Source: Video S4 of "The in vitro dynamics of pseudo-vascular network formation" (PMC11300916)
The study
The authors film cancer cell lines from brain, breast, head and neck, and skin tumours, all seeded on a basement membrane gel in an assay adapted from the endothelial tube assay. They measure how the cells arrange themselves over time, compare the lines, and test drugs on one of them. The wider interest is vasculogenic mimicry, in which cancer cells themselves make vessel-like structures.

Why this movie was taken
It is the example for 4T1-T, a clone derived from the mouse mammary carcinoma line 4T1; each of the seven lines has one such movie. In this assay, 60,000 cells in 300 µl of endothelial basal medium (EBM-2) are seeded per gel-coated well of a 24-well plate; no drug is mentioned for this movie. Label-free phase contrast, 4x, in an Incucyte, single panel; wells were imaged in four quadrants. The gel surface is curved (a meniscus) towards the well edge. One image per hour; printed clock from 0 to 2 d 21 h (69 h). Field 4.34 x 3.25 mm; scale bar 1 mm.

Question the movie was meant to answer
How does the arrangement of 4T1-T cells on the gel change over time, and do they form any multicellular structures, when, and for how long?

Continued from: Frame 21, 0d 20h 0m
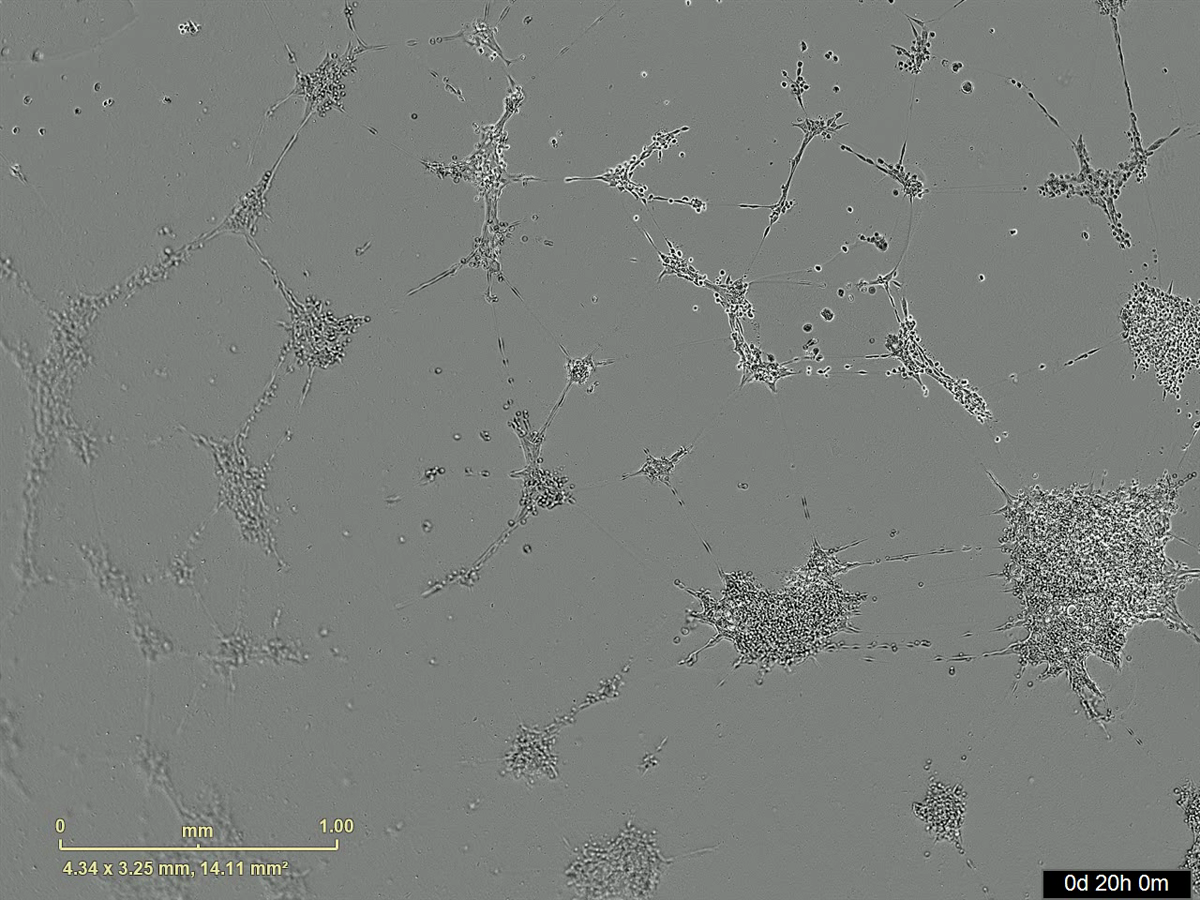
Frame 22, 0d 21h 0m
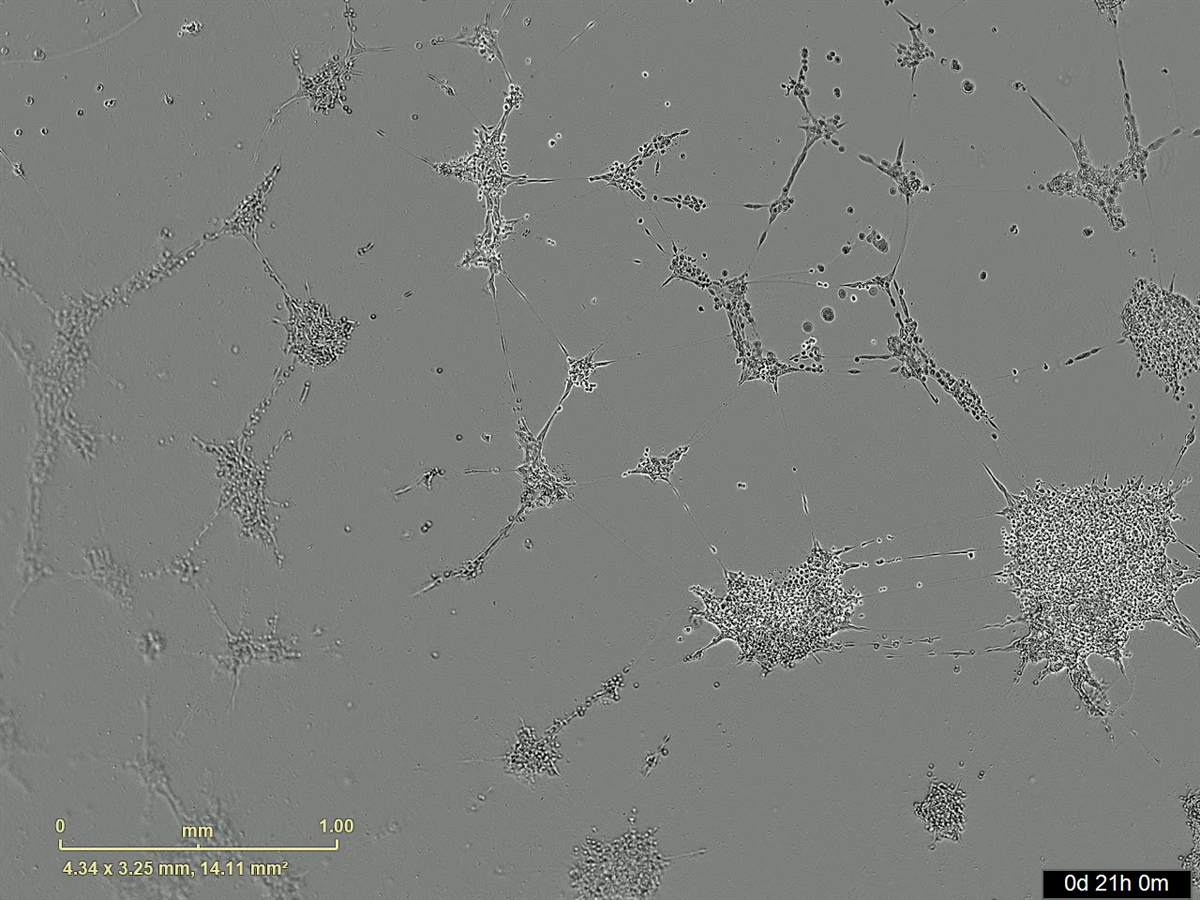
The 4T1-T cells are still trading links, with clear losses in the sparser network and new attempts at bridging around the islands. The long cord joining two clusters toward the upper paler region has parted within the hour, leaving a rounder clump on one side and a tapered stump on the other. This fits recoil after failure under tension. In the most blurred region, another chain splits into compact clumps.

Between the central mass and the main band, the strand I described as persistent now looks gappy. Its cells are spread out, with one very elongated cell near the band and a few single cells on a neighbouring faint line. They may be crawling along these tracks rather than forming a firm cord. At the end of the thick chain above the band, a spindle cell now points along a similar line toward a spike from the band, though the gap remains open. The large islands barely change shape, so remodelling is mostly at their edges and links.

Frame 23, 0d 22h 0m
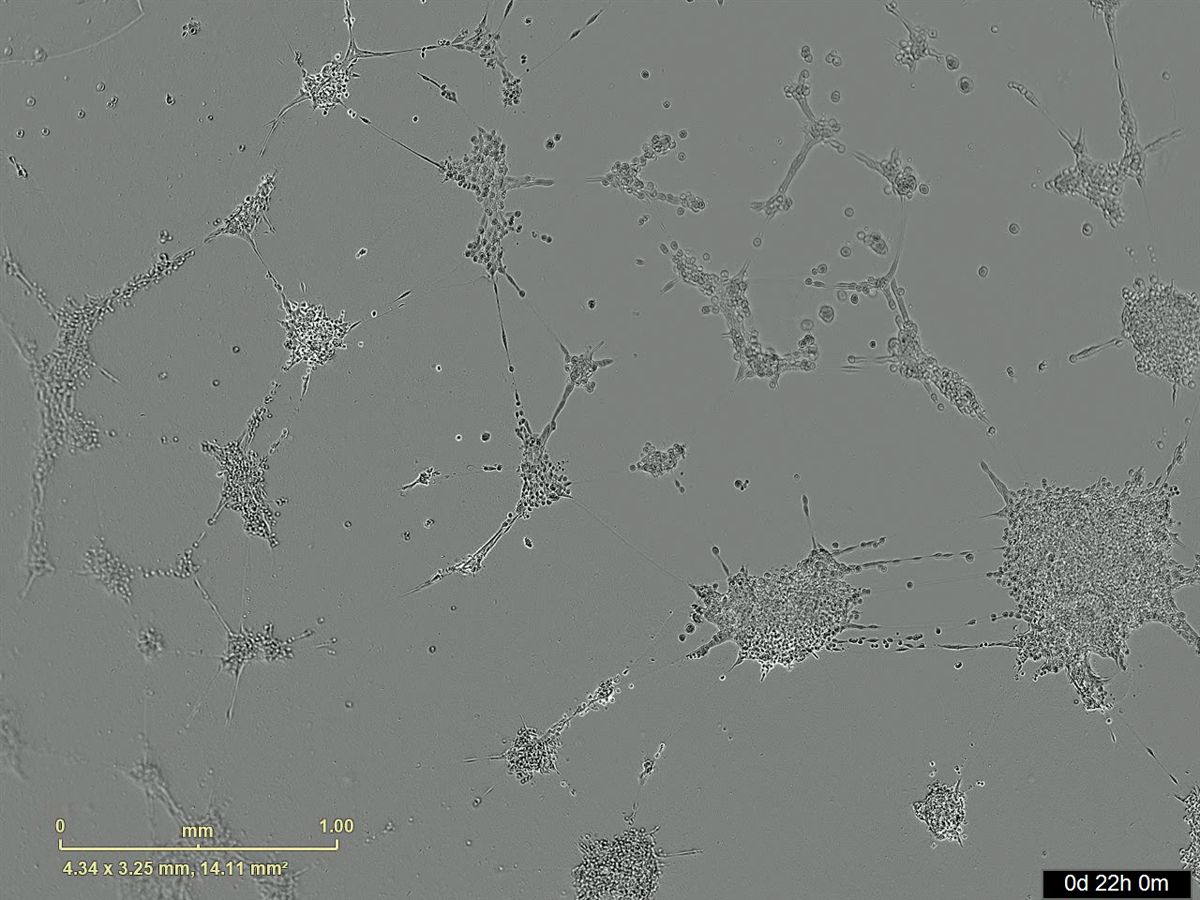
The 4T1-T cells are rebuilding links along the tracks between islands while the sparser network goes on losing and replacing its own. Between the central mass and the main band, spindle cells in the upper row have closed most of their gaps, leaving only a thin line to the band. A long cell near the band now lies in line with its edge in the row below, where gaps remain. Two spindle cells also stand out on a line between the band's lower limb and the island at the corner. This favours crawling along strained matrix or thin processes, so the gappy strand at 21 h was probably being refilled rather than simply failing.

Near the upper edge, spindle cells complete two strands from one cluster to its neighbours, while the large node below loses its link to the clump above it. A small star next to the central mass rounds up, and a nearby branched chain parts from the cluster below. The softer focus there could hide fine remnants.

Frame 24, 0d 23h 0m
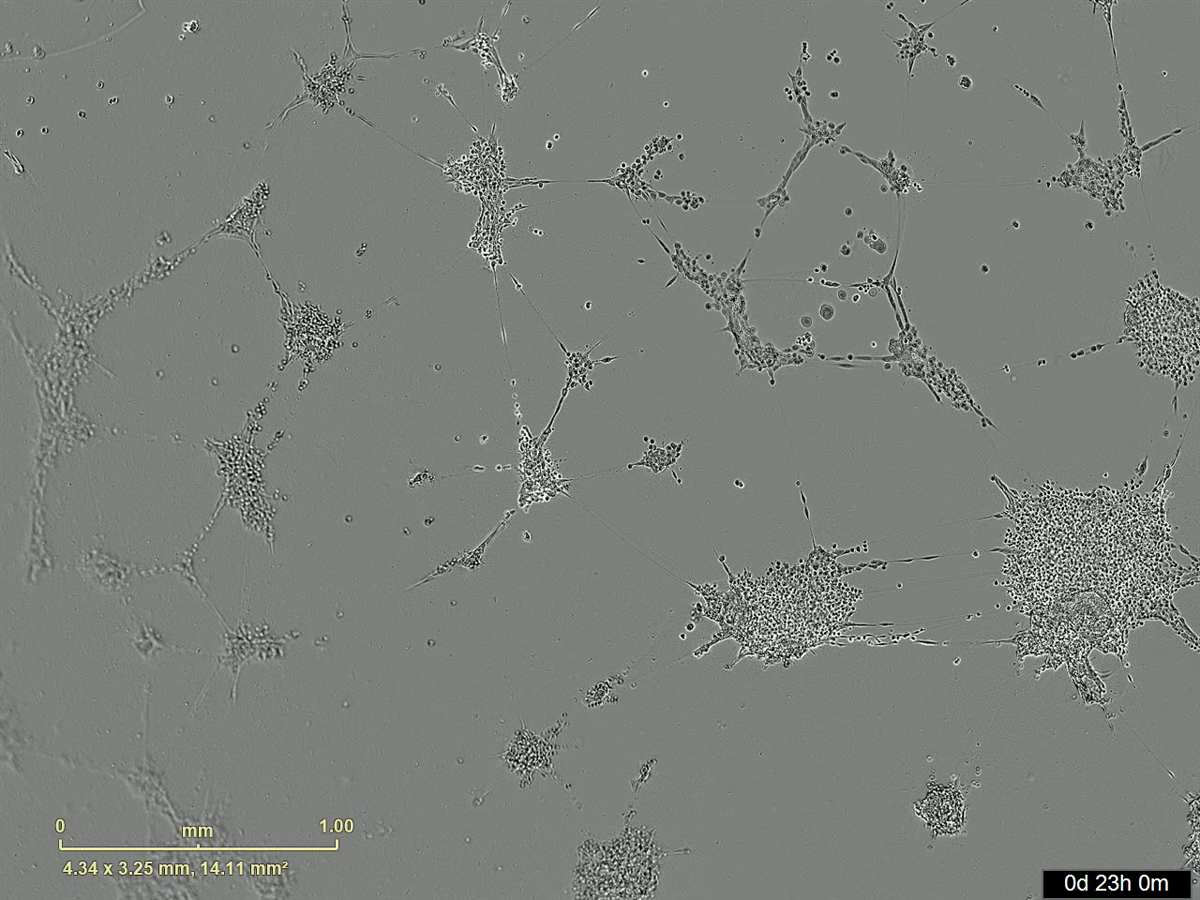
The 4T1-T cells are refilling links in the sparser network, following fine lines that join neighbouring clusters. The tall cluster and the cluster facing it across the next gap point spikes at each other along one thin line, as they already did at 21 h, so the line lasts while cells come and go. Spindle cells on two such lines now reach from that second cluster to the chain below it, and a row of spindle cells joins that chain to its neighbour. A spindle again sits on the line from the tall cluster to a small star, whose own cell points back at it. Softer focus hid some of this at 22 h, but cells have changed place since 21 h, which supports crawling along strained matrix or thin processes.

Losses continue. Both strands completed near the top at 22 h are thinner, one with a gap. Below the central mass, the chain between two clumps has parted, leaving both more compact, and the tall cluster's strand to the node below has thinned and become beaded. The upper row between the central mass and main band has gaps again, so the refilling I described at 22 h was temporary. The large islands hold their shape.

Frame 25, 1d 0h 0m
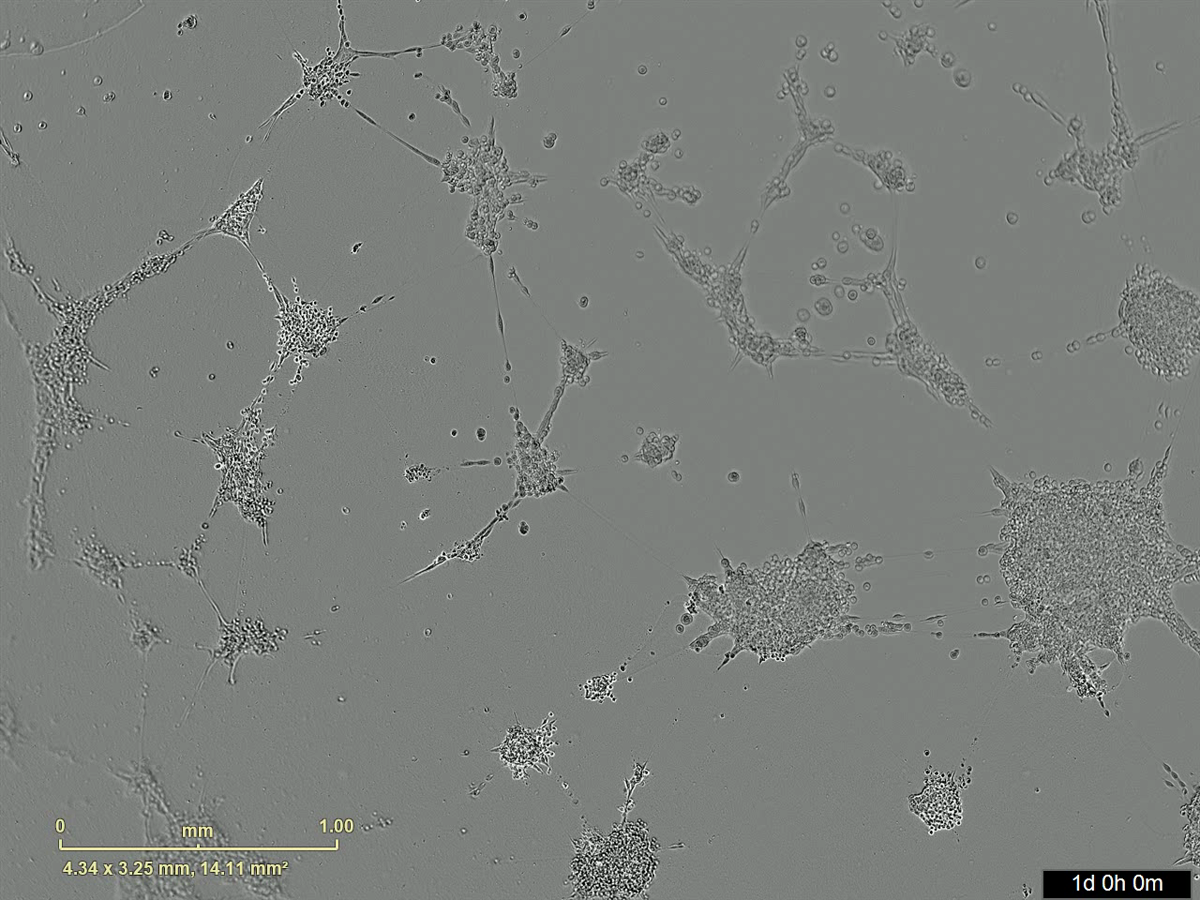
The 4T1-T cells are again filling tracks between sparser clusters, so these links are being restocked as well as lost. The star near the top and the tall cluster each hold a drawn-out cell on their shared line, and the two nearly meet, while the star also completes a spindle-cell cord to its other neighbour. The tall cluster's strand, which looked beaded at 23 h, now carries two drawn-out cells along the same line, though a gap remains above the node. That node has also regained contact with its tapered side chain, and an elongated pair now lies between it and the small clump beside it. Cells occupying pre-existing lines fit crawling and pulling along strained matrix or thin processes, rather than fresh searching.

Cohesion wins where few cells remain linked: the small clump below the central mass is now compact, with only scattered cells along its former tail. The large islands hold their shape. The focal plane now favours the paler side, so lines missing around the islands need not have broken.

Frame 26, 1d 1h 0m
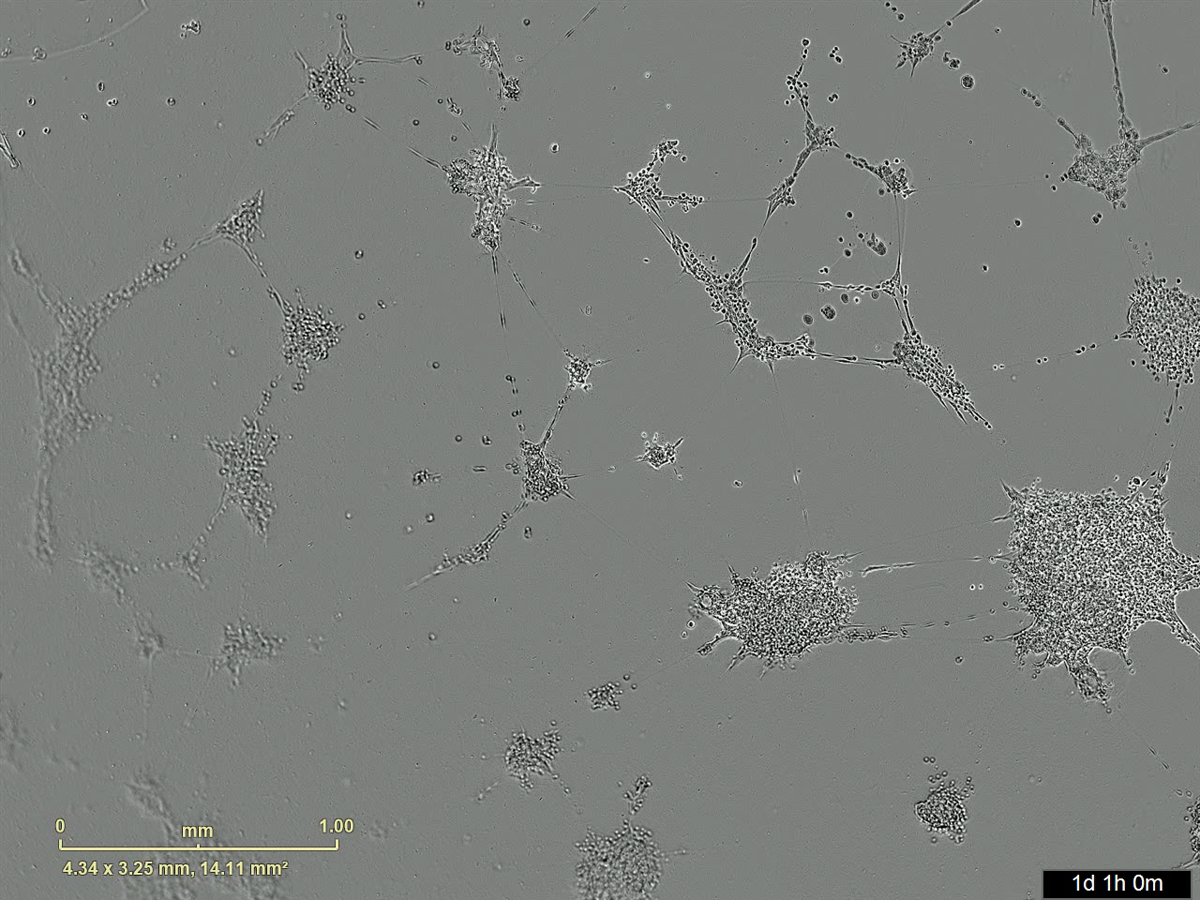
The 4T1-T cells are putting new spindle cells onto the lines between islands, while recently refilled links elsewhere thin out again. Facing the main band, the central mass now has a short row of elongated cells on the upper line, where at 24 h there was mainly one cell in mid-gap and rounded cells near the edge. The lower row reaches farther toward the band, though both rows still have gaps. Beyond the band's lower limb, spindle cells sit farther out from the corner island on the same line, as expected if they crawl along strained matrix or thin processes.

The sparser network gives back some of its gains. The facing spikes near the top have separated again, and the tall cluster's strand to the node below holds cells near the cluster but is broken lower down. The restocking I described at 24 h was therefore brief there. The large islands hold their shape. Softer focus on the paler side makes apparent breaks there uncertain.

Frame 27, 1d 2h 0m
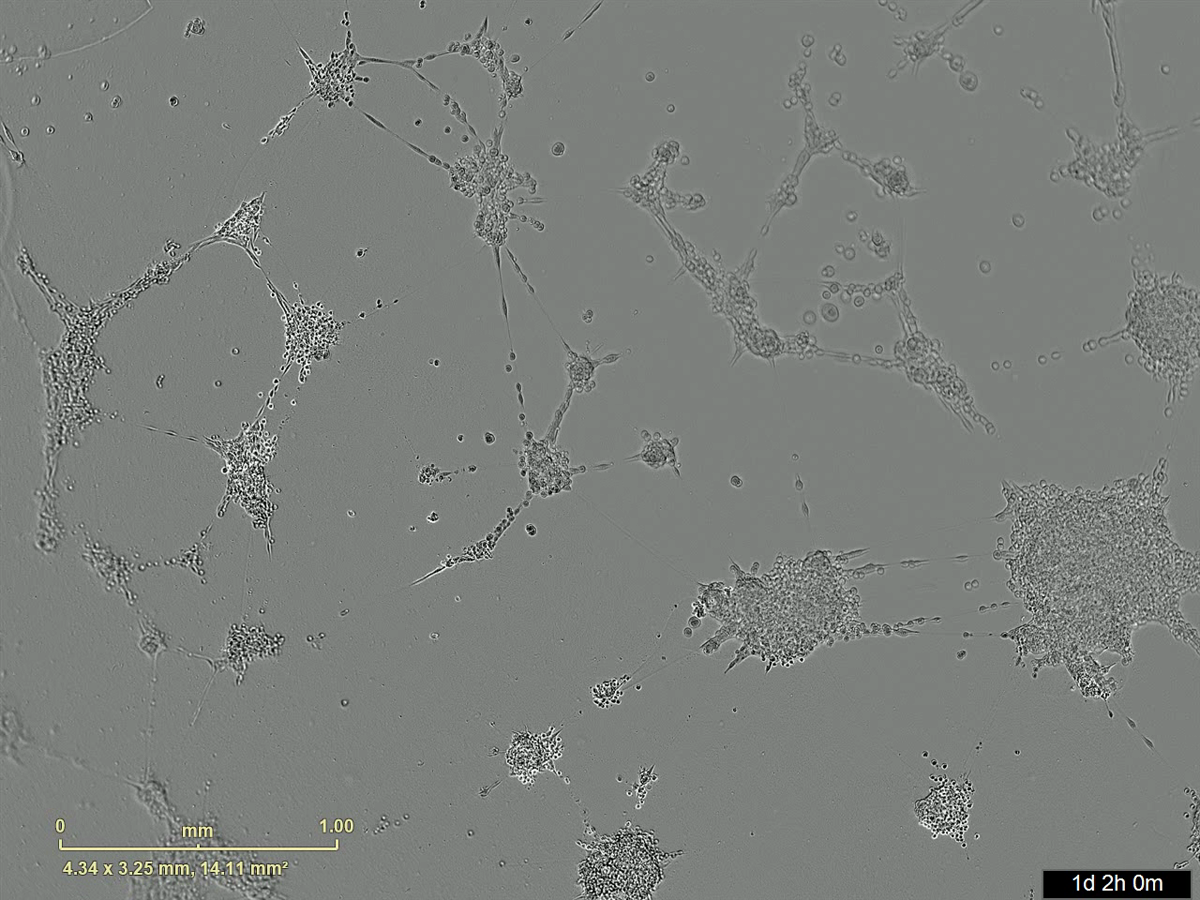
The 4T1-T cells are travelling along the lines between islands and restoring links in the sparser network. Beyond the band's lower limb, the spindle pair seen at 25 h now sits about 0.1 mm nearer the limb, where a third cell has drawn out on the same line. Between the central mass and the band, the single row on the upper line has spread into separate spindles, and the lower rows hold cells near both ends with gaps between. This favours crawling along strained matrix or thin processes over the building of firm cords.

Near the top, the facing spikes have rejoined, and the star, its neighbour and the tall cluster now enclose a small mesh. The tall cluster's strand again carries cells almost to the node below, which gains spindle cells pointing to the isolated star, so the losses I noted at 25 h were temporary or partly focus. Conversely, a short branch has separated from the bottom cluster. The large islands hold their shape; the upper right is too soft to judge.

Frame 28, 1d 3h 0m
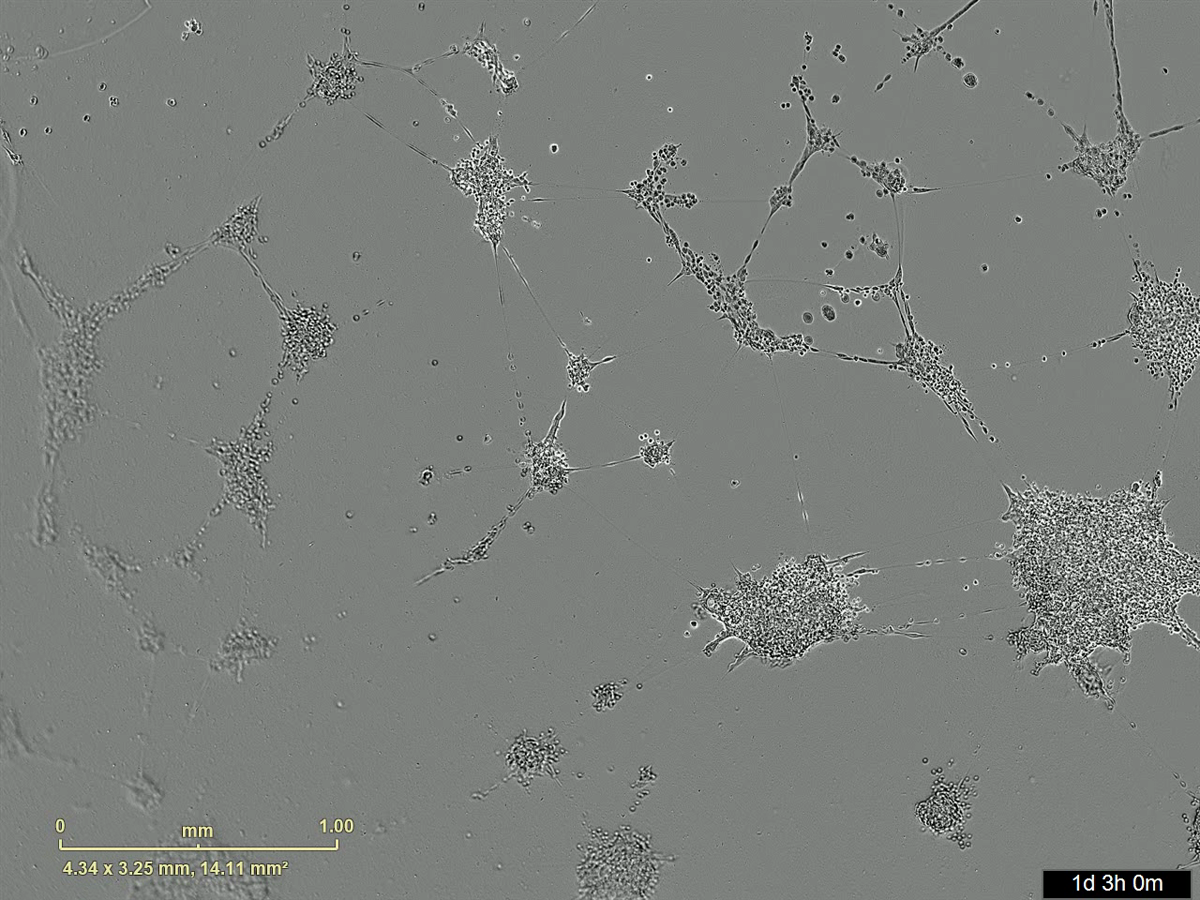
The 4T1-T cells keep redistributing along lines between islands, with links made and lost in about equal measure. Between the central mass and the main band, cells on a lower line now sit farther from the band, and the beaded row at the central mass has drawn out into forked spindles. Beyond the band's lower limb, the leading pair now lies closer to the corner island. If these are the same cells they have reversed since 26 h, so the lines probably guide travel both ways rather than imposing a direction; hourly frames cannot prove identity.

In the sparser network, the node completes a thin cord to the isolated star but loses its side chain to the star above, leaving a tapered stump. The mesh near the top has opened where the neighbour parts from the tall cluster, so it was brief.

Fine lines now cross many apparently empty gaps toward the upper right, but the focus has moved there and most may be older. The large islands hold their shape.

